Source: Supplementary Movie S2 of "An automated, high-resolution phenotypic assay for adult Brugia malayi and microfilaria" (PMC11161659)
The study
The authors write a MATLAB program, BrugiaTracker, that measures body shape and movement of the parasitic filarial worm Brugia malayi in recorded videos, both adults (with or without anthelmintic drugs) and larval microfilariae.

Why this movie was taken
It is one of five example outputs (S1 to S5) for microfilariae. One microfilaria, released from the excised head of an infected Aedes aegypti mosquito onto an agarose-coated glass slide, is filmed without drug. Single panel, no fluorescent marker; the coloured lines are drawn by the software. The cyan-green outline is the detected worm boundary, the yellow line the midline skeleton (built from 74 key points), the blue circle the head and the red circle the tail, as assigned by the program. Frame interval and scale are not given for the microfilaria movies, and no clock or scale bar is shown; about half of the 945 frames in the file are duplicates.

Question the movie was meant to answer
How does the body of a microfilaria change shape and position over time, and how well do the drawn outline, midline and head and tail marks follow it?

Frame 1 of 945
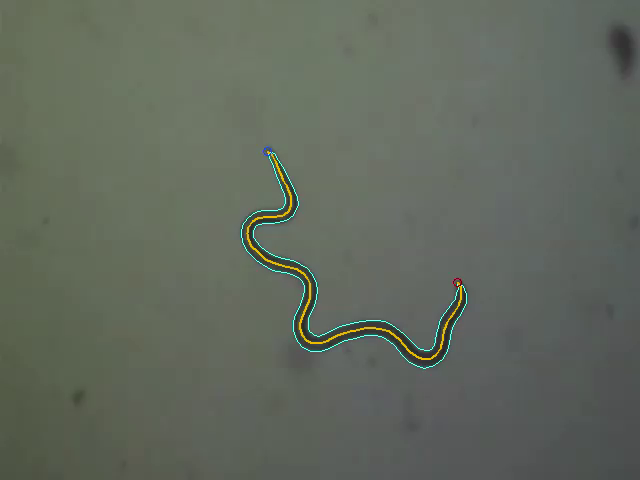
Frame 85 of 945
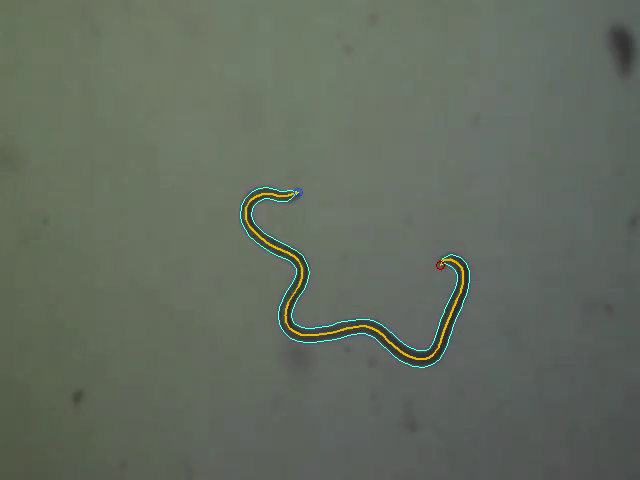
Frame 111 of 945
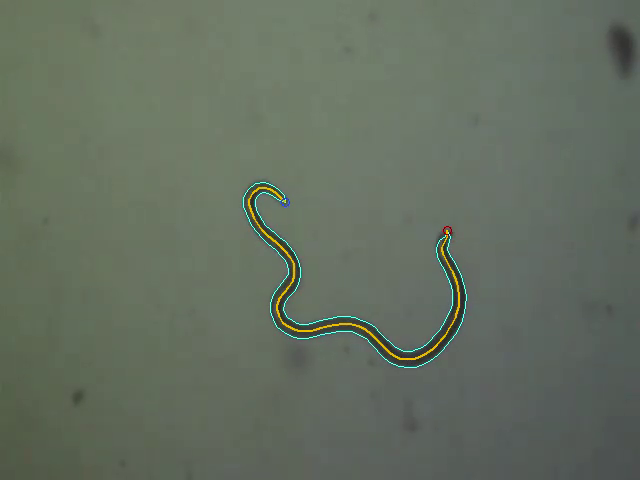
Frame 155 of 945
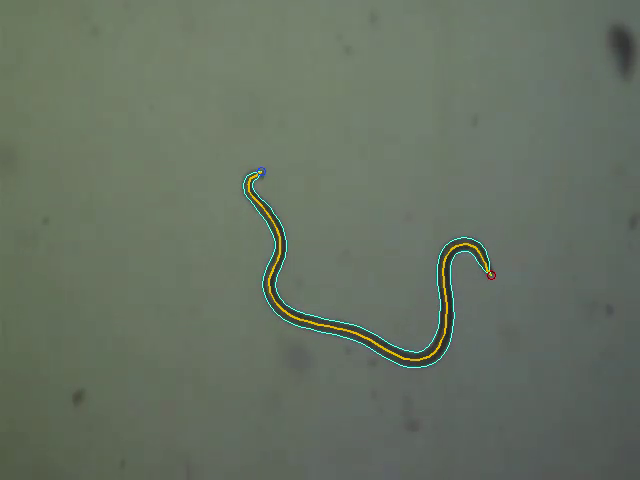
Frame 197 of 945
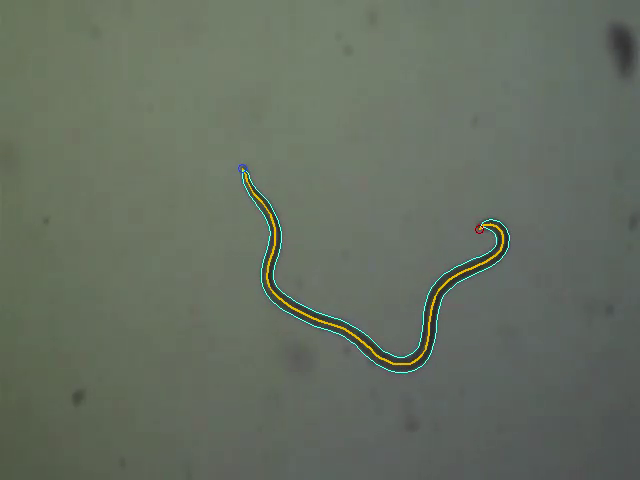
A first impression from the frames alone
The program's head and tail marks are probably swapped throughout. Seen: bends start mostly at the marked tail, that end leads, and its tip changes bending side far more often than the marked head, which mostly follows until its last bend runs off the end (e.g. frames 81-225, 399-499, 837-945). The marks stay on the same ends throughout. Known: nematodes usually crawl head first and search with the head. Inference: the marked tail is the true head, so every head-referenced output for this larva would be inverted. A consistent mark is not a correct mark. Sustained backward crawling or an active tail remains possible.

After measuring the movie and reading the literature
Worm tracker's head and tail marks look swapped
In this movie of one filarial larva the software's "head" circle sits on the thinner, mostly passive end and its "tail" circle on the blunter, searching end that starts most bends, so the marks are very probably swapped, although the paper's own figure for this larva puts the head at the other end.

The one test that would name the head outright, anatomy, cannot be made here: mouth, nuclei and anus are not resolved. What follows rests on behaviour, shape and the paper's own figure, for one larva with four others as comparison.

A microfilaria has a blunt head and a tapering tail, and most nematodes send bends backwards from a searching head (established knowledge). The first reader noticed that in Movie S2 the searching end carries the tail mark.

The pixels bear this out. Across 473 traced frames, bends travel from the red (tail) mark to the blue (head) mark in 90% of windows. The body slips a net 244 px towards red, and the red tip changes bending side about 23 times against 6 for blue. It is not constant: at about frames 220-320 waves and body reverse and the blue end leads. The marks never change ends.

A worm might crawl backwards, so shape is a separate test. The blue end is thinner in at least 99% of frames in the drawn outline and in 92% of sampled frames by raw darkness. The paper says the tail has the sharper angle; taper points the same way, though I did not measure the angle. By raw darkness, the thicker end is also the wave source and faster tip in 5 of 5 larvae. It carries the blue mark in S1, S3 and S5 and the red mark in S2 and S4. The outline measure is weak in S1 and S3.

Fig. 7E shows this larva, with the same track and reverse block, but its head colour lies on the movie's tail end. A short-base version of the forward test gives 82% forward with red as head and 21% with blue; the paper prints 80%. A longer base gives 65% and 32%: same direction, poorer match. So the marks in S2 are very probably swapped, but the idea that every head-based result for this larva is inverted is contradicted by the forward/reverse result.

In 4 of 4 panels I could match, figure colour and movie marks disagree. By thickness, the movie looks wrong in two and the figure in two. Bar timing supports the thicker end as head in 3 of 4 and is inconclusive for S5. Whether velocities in Fig. 8B are affected is untested.

Head-tail swapping under a sharpest-corner rule is a known fault with a built-in remedy in Track-A-Worm. What is left is a new instance in published example data, useful to anyone reusing it, and not new biology. The cause is unknown.

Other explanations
Marks right, larva crawls tail first for most of the recording: about 5%. For: waves can run either way, as at frames 220-320, and no anatomy is seen. Against: taper, Fig. 7E and the 80% forward figure.
Marks right, unusually active tail: about 1%. Against: waves and net slip of the whole body also run from, and towards, that end.
Tracking or image artefact: below 1%. Against: stable length, no switches, and the same measure gives the opposite sign in S1, S3 and S5.
Outline, focus or lighting bias making the blue end look thin: possible for the outline; raw darkness agrees in 92% of sampled frames, but both could share uneven lighting. The behaviour does not depend on it.

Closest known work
Nearest: PMC3724933, Track-A-Worm (opened). Same: sharpest corner = tail, identity carried from frame to frame, and a 'Swap' button because the tail may be taken for the head in all later frames. Differs: C. elegans, with a required manual check. Left as new: only that this has very probably happened in published example movies of another program and species (S2, and S4 by the same measures), in conflict with that paper's own figure.
PMC11161659 (source, opened): plots the same larva in Fig. 7E with the opposite head; does not, in the passages read, note the conflict.
PMC8903547 (opened): C. elegans head-thrash counter that adds grey value and asks the user whether to exchange head and tail when criteria disagree.
Searches on microfilaria locomotion and tail-first movement, tracking, and a correction to this paper gave no closer title; those papers were not opened.

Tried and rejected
Lagged correlation of curvature gave mixed signs and was dropped for the gradient measure and kymograph.
Outline widths in S1 and S3 are unreliable (thin, self-touching): S1 at 6% is 4.9 (blue) against 5.0 (red), and S3 at 25% is 6.8 against 7.1, against the rule. S4 outline is blue-narrower in only 71% of frames. Raw darkness was added; its differences are small in S1 (0.37 px) and S5 (0.31 px).
Side-change counts are not clean everywhere: in S3 at 15% from each tip they are 4 (blue) against 8 (red), and in S5 at 10-15% they are equal or reversed by one.
S1 was traceable in 364 of 473 frames.
S5 bars against Fig. 7A were not significant for any body region. The longer base weakens the percentage match.
A check returned nothing, so figures were judged by eye. No calls remain for more tests.

